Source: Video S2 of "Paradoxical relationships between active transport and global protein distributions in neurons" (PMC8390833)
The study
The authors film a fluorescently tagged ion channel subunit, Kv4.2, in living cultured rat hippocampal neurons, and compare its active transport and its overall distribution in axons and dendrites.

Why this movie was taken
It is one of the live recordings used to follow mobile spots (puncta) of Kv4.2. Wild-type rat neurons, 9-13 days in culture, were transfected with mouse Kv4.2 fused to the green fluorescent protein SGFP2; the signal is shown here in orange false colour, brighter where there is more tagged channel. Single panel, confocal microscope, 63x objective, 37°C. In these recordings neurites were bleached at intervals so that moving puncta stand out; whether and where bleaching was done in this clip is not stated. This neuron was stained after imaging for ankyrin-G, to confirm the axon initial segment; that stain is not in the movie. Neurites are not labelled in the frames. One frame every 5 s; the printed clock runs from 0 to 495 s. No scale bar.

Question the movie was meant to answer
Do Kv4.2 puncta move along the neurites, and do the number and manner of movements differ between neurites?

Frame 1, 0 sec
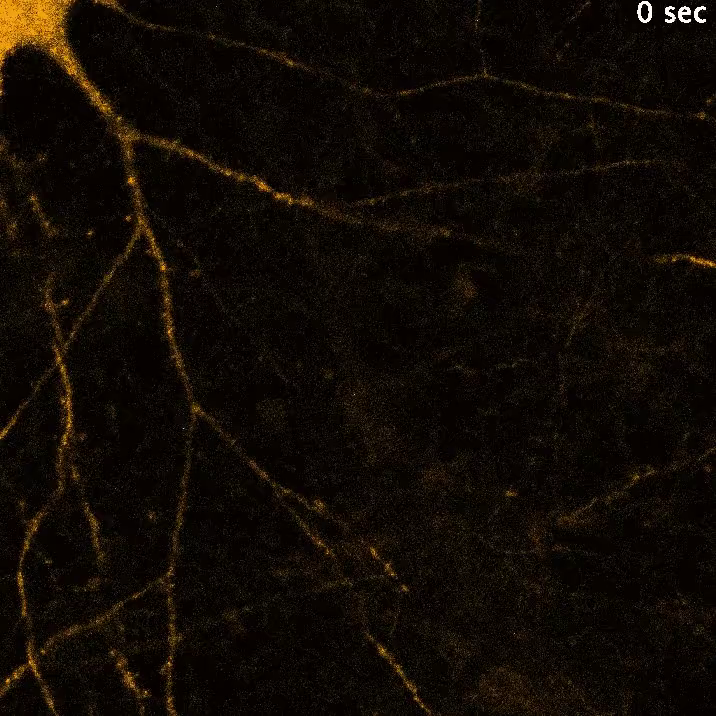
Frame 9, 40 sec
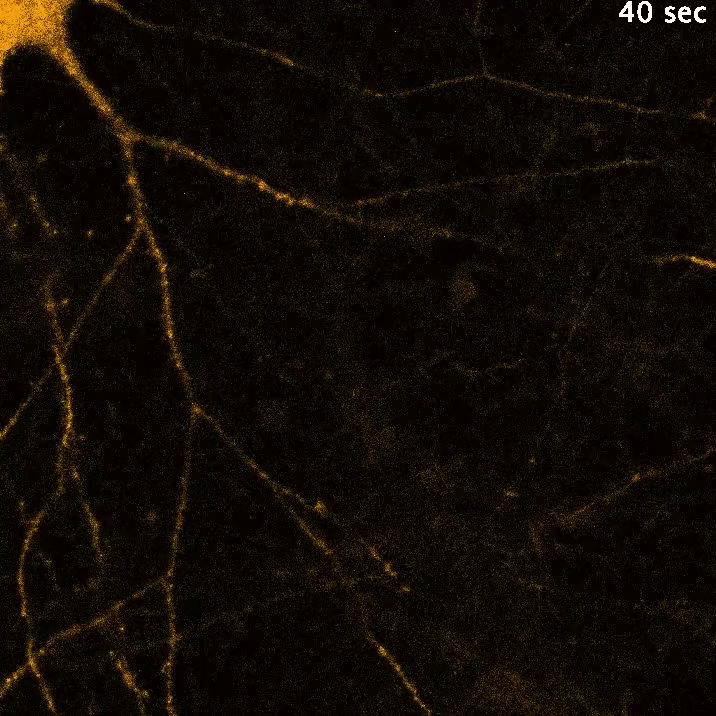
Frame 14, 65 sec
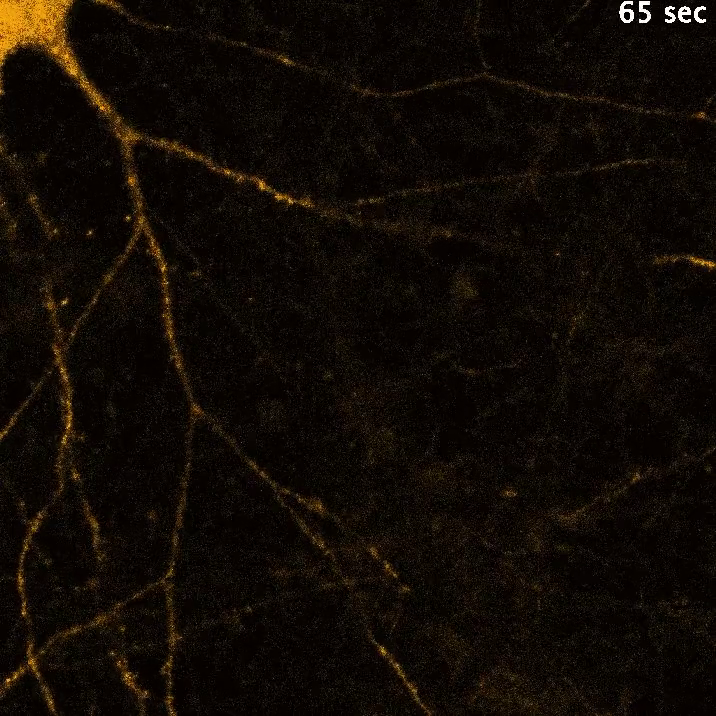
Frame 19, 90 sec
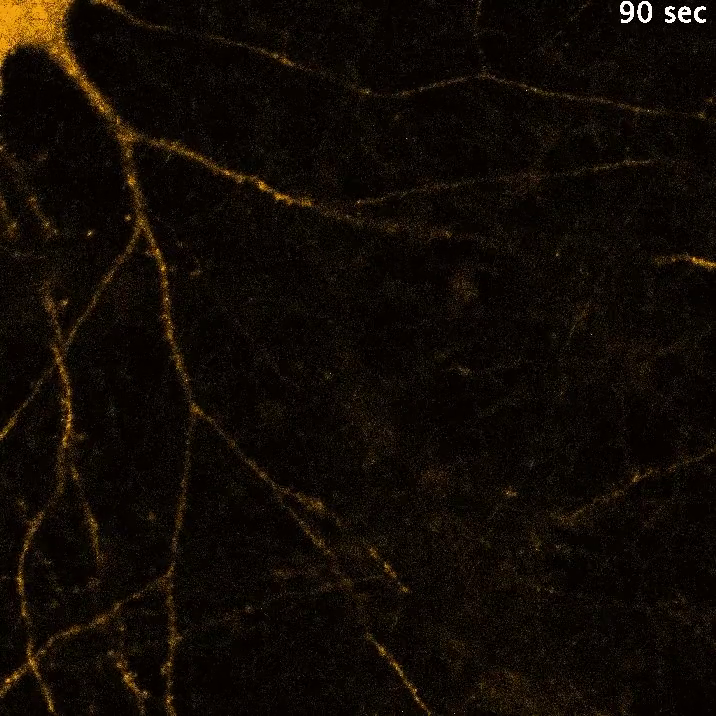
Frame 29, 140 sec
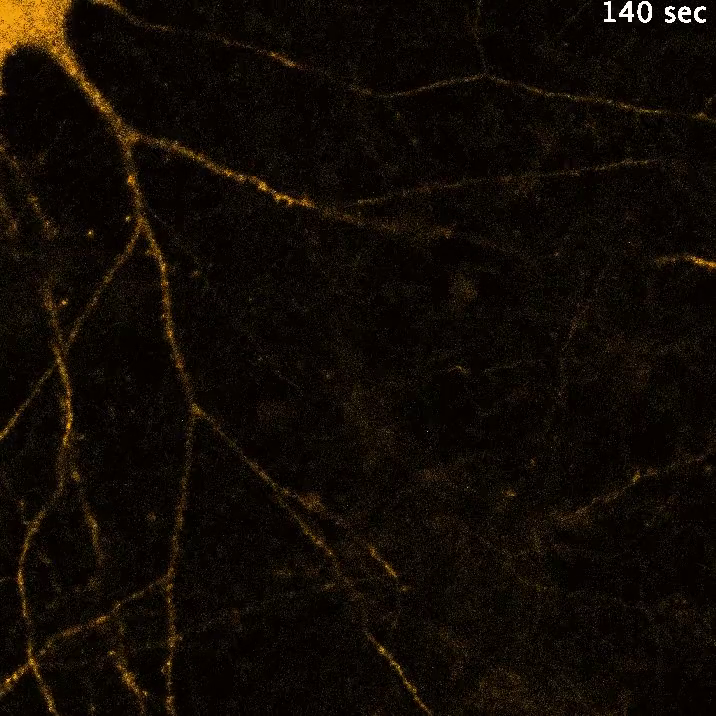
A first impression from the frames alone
A Kv4.2 punctum travels stepwise toward the soma, with short hops and long pauses, in the probable axon. Seen in frames: successive positions of one best-followed punctum lie progressively nearer the soma (0, 90, 250, 295, 365 s). It first creeps almost frame by frame, then waits up to about a minute between hops, the largest crossing more than three process widths in one 5 s interval. Identity across the resident patch (about 50-85 s) is inferred. Established knowledge: axonal microtubules point plus-end outward, so inward motion there usually means dynein, and Kv4.2 is usually considered somatodendritic. Inference: this could be retrieval of misdelivered channel, endosomal return, or an overexpression effect. The change from steady creep to stop-and-go partway along is unexplained.

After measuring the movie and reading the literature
Channel spot stop-starts toward cell body in axon
In one stain-confirmed axon, one spot of tagged Kv4.2 channel moved in short steps with long waits toward the cell body, at least 12 µm and probably 16 µm in six minutes, and then stayed still until the film ended.

Kv4.2 is a mostly dendritic potassium channel, so a carrier heading back along an axon invites the idea of retrieval. What cannot be tested here comes first: the motor, the organelle, and why it returns. No second ankyrin-G-stained axon is available, so everything below rests on one track in one axon.

The movement is real. A kymograph along the thin upper process shows a spot stepping inward, about 16 µm from 0 to 365 s if it is one object throughout, and 12 µm in the secure part after 85 s. It creeps for 40 s at 0.076 µm/s, enters a bright resident patch, emerges, and alternates waits with moves. The largest 5 s step is 1.8 µm, two to three process widths. It nearly stands still from 105 to 245 s, and stays parked for the last 125 s. Drift is at most 0.15 pixel and light is stable.

Some measurements weaken the single-object reading. Excess light is 165 before the patch and about 300 after it, and the summed patch light does not drop when the spot leaves, so cargo may have been gained or exchanged there. Light falls again at the last move, when a second spot appears behind, so a split is possible. During one wait the spot slips outward by about 4.5 pixels. My shuffle test was passed by all seven control segments as well, so it is not specific.

The process is the axon: Fig. S1D shows this movie's first frame with ankyrin-G on it. Retrograde microtubule transport is the likeliest cause, supported by the direction and by the authors' colchicine result; dynein is inferred. The change from creep to stop-and-go does not require a change of mechanism, and waits did not fall significantly on previously lit sites.

The source paper reports the class, not the track. Its axonal puncta are usually fast and little stalled; this one has a stall fraction of 0.84 to 0.89 and lies in the plotted tail of Fig. 3B. Fig. S7A has a similar slow axonal trace. Axonal direction was not reported. Stop-and-go return is known for axonal endolysosomes, and retrieval at the initial segment is reviewed for other cargoes.

One lead remains. The parking place lies within about 1 µm of where the bright ankyrin-G ends in Fig. S1D, by my reading. It is one event, with imperfect registration and earlier waits elsewhere, so I give a true checkpoint 8%. Aligning many inward tracks to the ankyrin-G edge would settle it.

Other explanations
1. Exchange or merger inside the resident patch at 45-85 s, so that the early creep and the later steps are different spots or a spot that gained cargo (about 20%; compatible with retrograde carriage of each part): for, light 165 before and about 300 after, and patch sum not falling on exit; against, the peak site rises and falls. 
2. Separate blinking or refocusing spots (about 8%): against, near-constant light from 105 to 335 s and a continuous kymograph; for, the light loss at the last move. 
3. Slow myosin- or actin-based return (about 10%): for, slow mean speed; against, the 0.36 µm/s step (a lower bound at 5 s sampling) and Janssen et al., who find that myosin-V anchors cargo rather than driving retrograde runs. 
4. Drift, focus or bleaching (under 2%): drift at most 0.15 px, neighbouring spots stay fixed. 
5. Wrong neurite (under 3%): ankyrin-G marks this process.

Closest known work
Nearest: PMC8390833 (source, opened by passages). Same cargo and movie, and stepped axonal tracks are drawn; what is left is only the inward direction and ankyrin-G-referenced position of one track. 
PMC11112122 (opened by passages): endolysosomes in hippocampal axons have net retrograde displacement (median 9.1 µm), pauses about 16 s, retrograde speed 0.48 µm/s; same stop-and-go type, faster, shorter pauses, other label. 
PMC4814528 (opened by passages): review of retrieval of escaped somatodendritic organelles at the initial segment by dynein (Kuijpers 2016, not opened) or myosin; other cargoes. 
PMC5581344 (opened by passages): myosin-V immobilises cargo in the proximal axon and does not drive retrograde transport; induced recruitment. 
PMC9433327 (opened by passages): dendritic receptors endocytosed at the initial segment and sent to late endosomes; not followed for Kv4.2.

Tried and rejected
Preferred docking sites: not supported (p=0.28 resident, 0.10 transient). Switch of motion mode: not established from 1 track. Shuffle test as specific evidence: rejected, 7 of 7 control segments also pass. General inward bias: not shown; automatic paths in the other three axonal segments had net +45, -50 and -7 px (inward positive), and jump between spots, so were not scored. Drift, bleaching and wrong neurite: unlikely.

